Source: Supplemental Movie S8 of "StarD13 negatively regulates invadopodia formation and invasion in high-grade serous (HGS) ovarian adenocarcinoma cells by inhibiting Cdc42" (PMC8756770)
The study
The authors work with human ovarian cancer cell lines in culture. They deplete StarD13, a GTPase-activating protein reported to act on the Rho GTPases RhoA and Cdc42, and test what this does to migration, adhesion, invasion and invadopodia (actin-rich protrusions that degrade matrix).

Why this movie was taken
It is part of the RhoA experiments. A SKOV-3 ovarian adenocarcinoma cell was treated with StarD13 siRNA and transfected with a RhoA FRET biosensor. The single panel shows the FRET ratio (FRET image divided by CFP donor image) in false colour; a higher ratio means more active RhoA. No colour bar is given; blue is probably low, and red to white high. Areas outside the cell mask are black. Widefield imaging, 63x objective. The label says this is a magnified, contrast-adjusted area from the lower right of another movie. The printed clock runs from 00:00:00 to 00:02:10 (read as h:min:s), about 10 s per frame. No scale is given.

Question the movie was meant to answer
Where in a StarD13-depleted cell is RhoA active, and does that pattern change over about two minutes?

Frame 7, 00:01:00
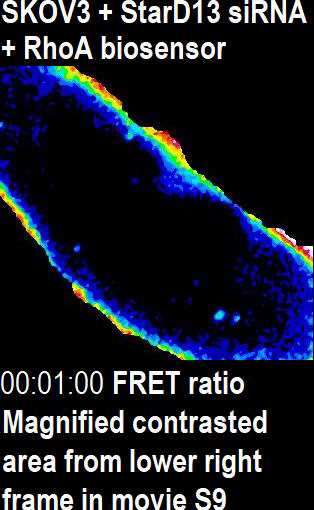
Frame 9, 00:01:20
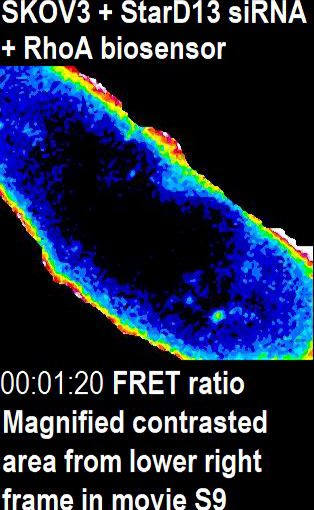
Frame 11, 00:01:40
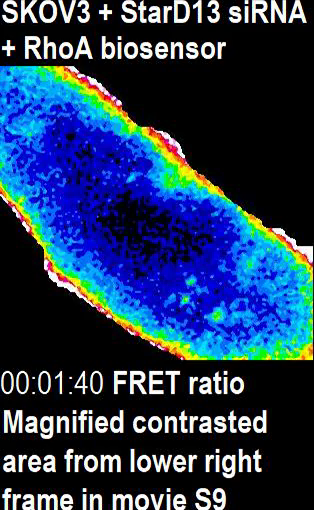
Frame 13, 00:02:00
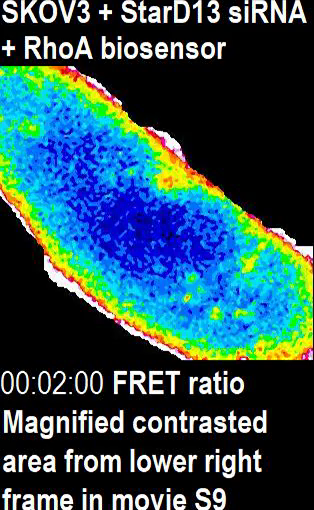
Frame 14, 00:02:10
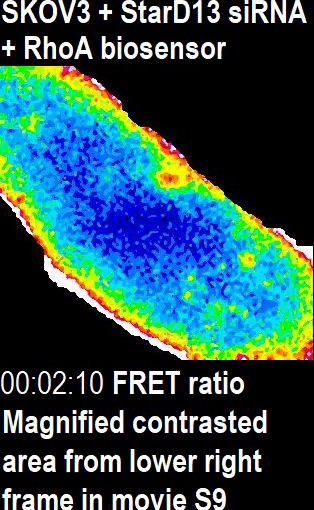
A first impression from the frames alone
A fixed juxtacortical patch gains RhoA ratio faster than the cytoplasm around it and condenses to a hot centre. Seen: low ratio reaches inward here by 50-60 s. It becomes intermediate by 80-100 s, high by 120 s and a compact hot spot at 130 s, with no inward travel. Neighbouring interior at a similar depth stays lower. The patch keeps condensing at 130 s although the bulge's saturated cap beside it shrinks, so it is not just an inward smear of the mask-edge artefact. From the earlier notes: CFP at the same place in the matching companion cell goes from dimmer to brighter than its surroundings. Elsewhere more sensor goes with a lower ratio, so sensor-rich and high-ratio together is unusual. Inference: folded membrane, a vesicle cluster or a recycling/Golgi-type compartment between core and cortex could gather membrane-bound active RhoA. A fixed GEF site is possible but not shown. A structure coming into focus could explain the timing but does not by itself explain a high ratio.

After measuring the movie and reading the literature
Hot RhoA patch, apparently in the control cell
In one cell a fixed patch under the edge does gain RhoA-sensor ratio faster than its surroundings, but the image data and a figure place it in the control cell, at a sensor-bright body, and the movies cannot separate local RhoA activation from focus, bleaching or autofluorescence.

What cannot be settled comes first: no FRET or YFP time series, z-series or non-binding sensor exists for this cell, so the cause of the rise is untested.

The patch is real in the pixels, in 1 cell. At a fixed spot about 22 px inside the edge, the decoded ratio climbs from 1.3 to 9.6 display steps between frames 6 and 14; cytoplasm at equal depth climbs from 0.3 to 5.4. It ends about four standard deviations above matched discs, though before the last frames 8-21 of 445 discs were as high. The bulge cap falls in frame 14 while the patch still rises, against simple rim smear. The onset at 50-60 s is a display-floor effect: S7 shows a slight excess from frame 1.

The cell is apparently not StarD13-depleted. Its outline fits the S7 Luciferase cell with 1.3% mismatch, against 3.0-3.7% for the StarD13 cell. Supplemental Fig. S4A prints the same zoom, hot spot included, under Luciferase siRNA. Two labels out of three therefore say control; pixels cannot prove the treatment. S8 should not be used as evidence about StarD13 loss until this is resolved.

The patch coincides with a CFP-bright body in frame 14, beside a dim oval that is probably the nucleus. That supports the first reader's idea of a sensor-gathering body; its identity, membrane content and RhoA activity are untested. CFP contrast with the flank rises from about 1.15 to 1.39, mostly after frame 8, while DIC sharpness rises and CFP elsewhere fades about 20%. Bright with high ratio is not unusual here: in 1 other RhoA cell, 20 of 20 brightest puncta have a raised ratio at frame 1 and 18 of 20 at frame 14.

Some results oppose an artefact reading. In that faster-fading StarD13 cell the mean ratio first fell and puncta excess fell from 2.78 to 2.03, so fading alone does not predict the gain. CFP and ratio matched only weakly at frames 10 and 12. With the Cdc42 sensor, some dots begin with low ratio.

I therefore put focus plus bleaching or background drift at about 45%, autofluorescence 20%, real local RhoA gain 20%, rim smear 10% and invadopodium 5%. The three artefact readings together are favoured, not shown. The paper displays the patch and reports RhoA-positive dots, with no bleach correction found in the text. RhoA bursts on closed macropinosomes are published. What remains new is one untested time course.

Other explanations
1. Real local gain of active RhoA at this body: about 20%. For: about 4 SD above matched cytoplasm at frame 14; continues as the cap falls; fading alone did not do this in the StarD13 cell. Against: gain tracks CFP contrast and a whole-cell rise; no control sensor.
2. Bleach-resistant autofluorescence with relatively more 535 nm emission: about 20%. For: CFP there falls about 6% against about 20% elsewhere. Against: puncta excess fell, not rose, in the fading StarD13 cell; no untransfected cell shown.
3. Edge-mask or background-subtraction smear from the bulge: about 10%. For: the patch joins the rim until late, and rim ratios are saturated. Against: about 22 px deep; rises as the cap falls.
4. Invadopodium, the authors' reading of dots: about 5%. Against: large, at the flank of the probable nucleus; no cortactin, TKS or matrix marker in this cell, so not excluded.
5. Effect of StarD13 depletion: no evidence, if the S7 and Fig. S4A labels are right.

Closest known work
Nearest: PMC8756770 (source, passages opened): Fig. S4A shows this same cell and patch, and the text reports RhoA-positive dots. Left as new: only the time course of this one patch, cause untested.
PMC8418531 (passages opened): background, noise and out-of-focus light in widefield ratio imaging create false ratios, chiefly at edges; mentions drift from bleaching. Differs: does not address an interior patch.
PMC3818223 (passages opened): RhoA sensor bursts on vesicles after macropinosome closure in fibroblasts. Same: local high ratio on an internal body. Differs: identified macropinosomes; none identified here.
PMC7487901 (passages opened): same group, RhoA sensor in fixed A549 cells, whole-cell ratios; no such patch in the passages read.
PMC2603592, PMC4592971, PMC4766498: not opened, abstracts only; RhoA activity dynamics in migrating cells or at the periphery.

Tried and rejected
Coarse mask correlation alone did not separate the two S7 cells (0.936 against 0.929); fitted mismatch did (1.3% against 3.0-3.7%). Frame-by-frame outline matching was uniquely best at the same frame in only 2 of 7 frames (10 and 14); the rest were ties or within 0.0001, except none was clearly wrong, so it supports same cell more than exact frame pairing. The 0.75-0.94 interior ratio correlation partly reflects the shared rim-to-core gradient and was not run against the StarD13 panel. Mask-to-CFP registration alone put the patch about 10 px off. Two scripts returned nothing and were replaced. My earlier claim that bright-and-high-ratio is a general rule was narrowed: it is measured in 2 RhoA cells, and S6 (Cdc42) shows some low-ratio dots at frame 1. Literature searches for a Golgi or perinuclear RhoA-sensor signal found no direct match. No tool calls were left for further tests.

